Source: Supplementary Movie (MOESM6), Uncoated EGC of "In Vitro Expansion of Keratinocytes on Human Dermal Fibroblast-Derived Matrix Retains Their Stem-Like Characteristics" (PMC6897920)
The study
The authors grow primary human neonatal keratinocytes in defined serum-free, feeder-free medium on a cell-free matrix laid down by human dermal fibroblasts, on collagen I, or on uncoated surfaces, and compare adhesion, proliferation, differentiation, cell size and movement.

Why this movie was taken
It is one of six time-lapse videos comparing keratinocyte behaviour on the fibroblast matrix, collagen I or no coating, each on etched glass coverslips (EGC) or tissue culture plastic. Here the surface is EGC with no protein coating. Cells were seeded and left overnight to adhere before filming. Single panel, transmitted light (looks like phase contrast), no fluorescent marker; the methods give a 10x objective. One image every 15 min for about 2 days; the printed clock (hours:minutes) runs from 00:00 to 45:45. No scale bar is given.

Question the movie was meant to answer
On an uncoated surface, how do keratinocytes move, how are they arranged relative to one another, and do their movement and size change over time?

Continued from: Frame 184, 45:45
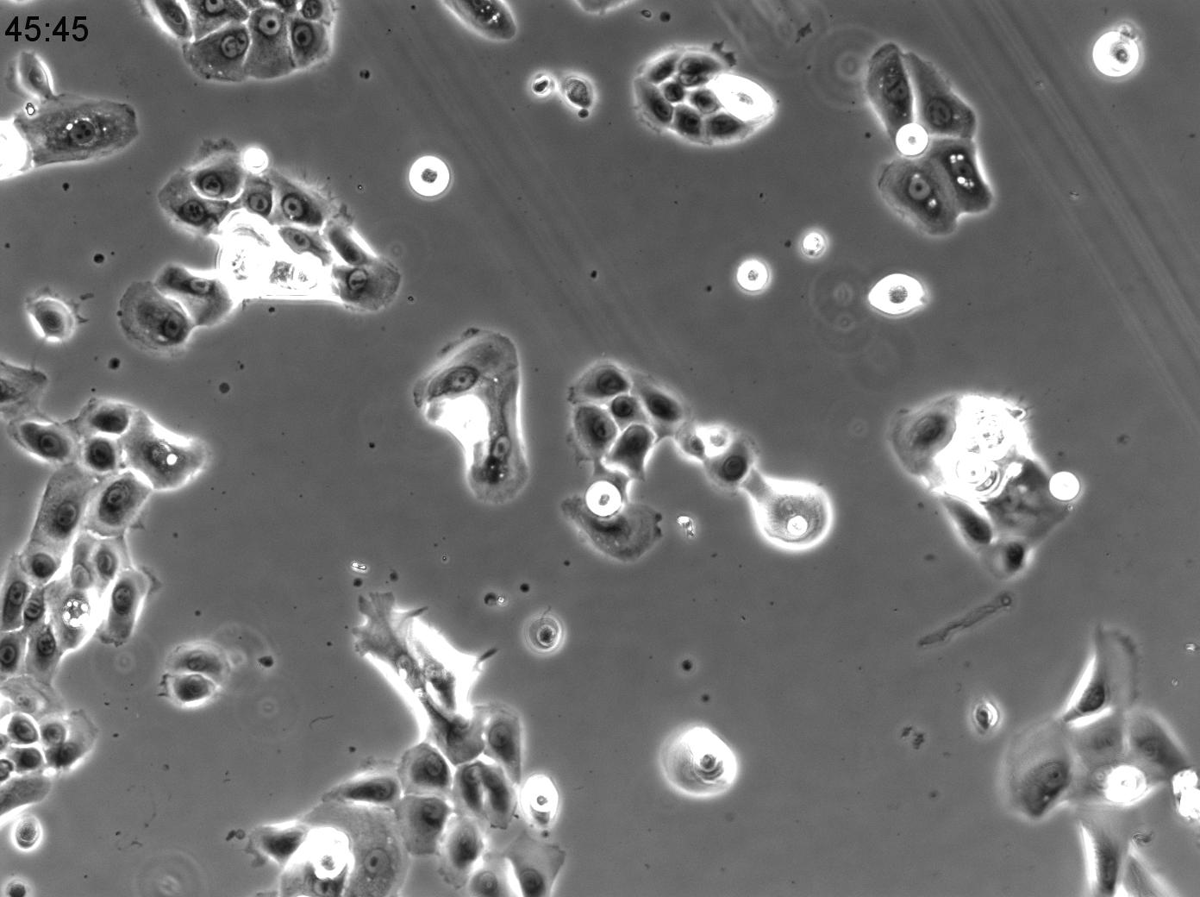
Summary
Keratinocytes on bare glass crawl by spreading, retracting and respreading, probably on patchy matrix they secrete themselves. At 00:00 they are single cells, pairs, chains and small clusters. Until about 12:45 most shuffle locally, while a few solitary cells travel several cell lengths and touch others without staying. Outlines change less and less over this time. From 13:00 to 24:00 contacts form, stretch, break and reform, as at the left-hand island's bridge.

Divisions occur throughout, clearest at 04:30–05:15 in the central pair, 27:30–28:15 on the island's edge and 37:45–39:15 in the right-hand group. Rounding alone is not division: the central trio piles up from 08:45 and opens again at 18:30–19:00. The upper-centre pair becomes a tight colony of about eight small cells around one tall, bright cell by 45:45. From 31:15 onward, division, joining and sliding with persistent contact enlarge several groups, and the left-edge groups fuse into a strand.

Adhesion stays unequal: some spheres never spread, and others are pulled along by neighbours. One tall cell comes off the right-hand group and lodges on another pair (19:30–23:30). The broad binucleate cell gains vesicles by 20:00, barely travels, and has narrowed and retracted by 45:45.

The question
The movie answers this partly. Keratinocytes move actively but mostly locally, with rare fast migrants (08:45–19:00). They begin as scattered cells and loose groups (00:00) and end in larger, often compact groups, with isolated cells remaining (45:45). Neighbours bind reversibly, yet larger groups usually persist.

Movement slows early, then holds steady. After correction for stage drift, outlines change over about 26% of the covered area per 15 min at 04:15–06:00, 13% at 12:00–15:00 and 9–12% from 15:00 on, and the steps of isolated cells shrink too. Size stays mixed. Small cells become more common within dividing groups, the binucleate cell shrinks in spread area, and general enlargement is not evident, although total cell cover rises from about 25% of the field at 09:00–12:00 to 33% at the end. Without a scale bar I cannot give absolute speeds. The companion cultures on collagen and fibroblast matrix start denser, so these behaviours cannot be put down to the missing coating from these movies alone.

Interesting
First, the upper-centre pair makes a compact colony while single cells elsewhere stay single (00:00, 31:15, 45:45). Its divisions come in bouts, at about 02:15, 18:00–20:45 and 38:00–42:45. Bouts 15–20 h apart fit the 19 h median cycle of expanding human keratinocyte colonies, against 30 h in differentiating ones (PMC10935907). Progenitors may therefore differ in growth potential, or neighbours or shared matrix may favour division. I am fairly sure of the growth, unsure of the cause. Lineage tracking, EdU, and seeding singles versus pairs would test it.

Second, tall, bright, vesicle-rich masses persist within the island (20:00–45:45), and one fills the right-hand group by the end. They could be stratifying, differentiating or dying cells. The masses are clear, their nature is not. Confocal imaging with involucrin, cleaved caspase-3 and lipid stains would separate these.

Third, some isolated spheres remain almost fixed relative to debris for 45 hours, while others are towed by neighbours. Failure to spread therefore need not mean detachment; I am moderately sure. Viability dyes, laminin-332 staining and a gentle flow assay would distinguish dead, matrix-poor and anchored cells.

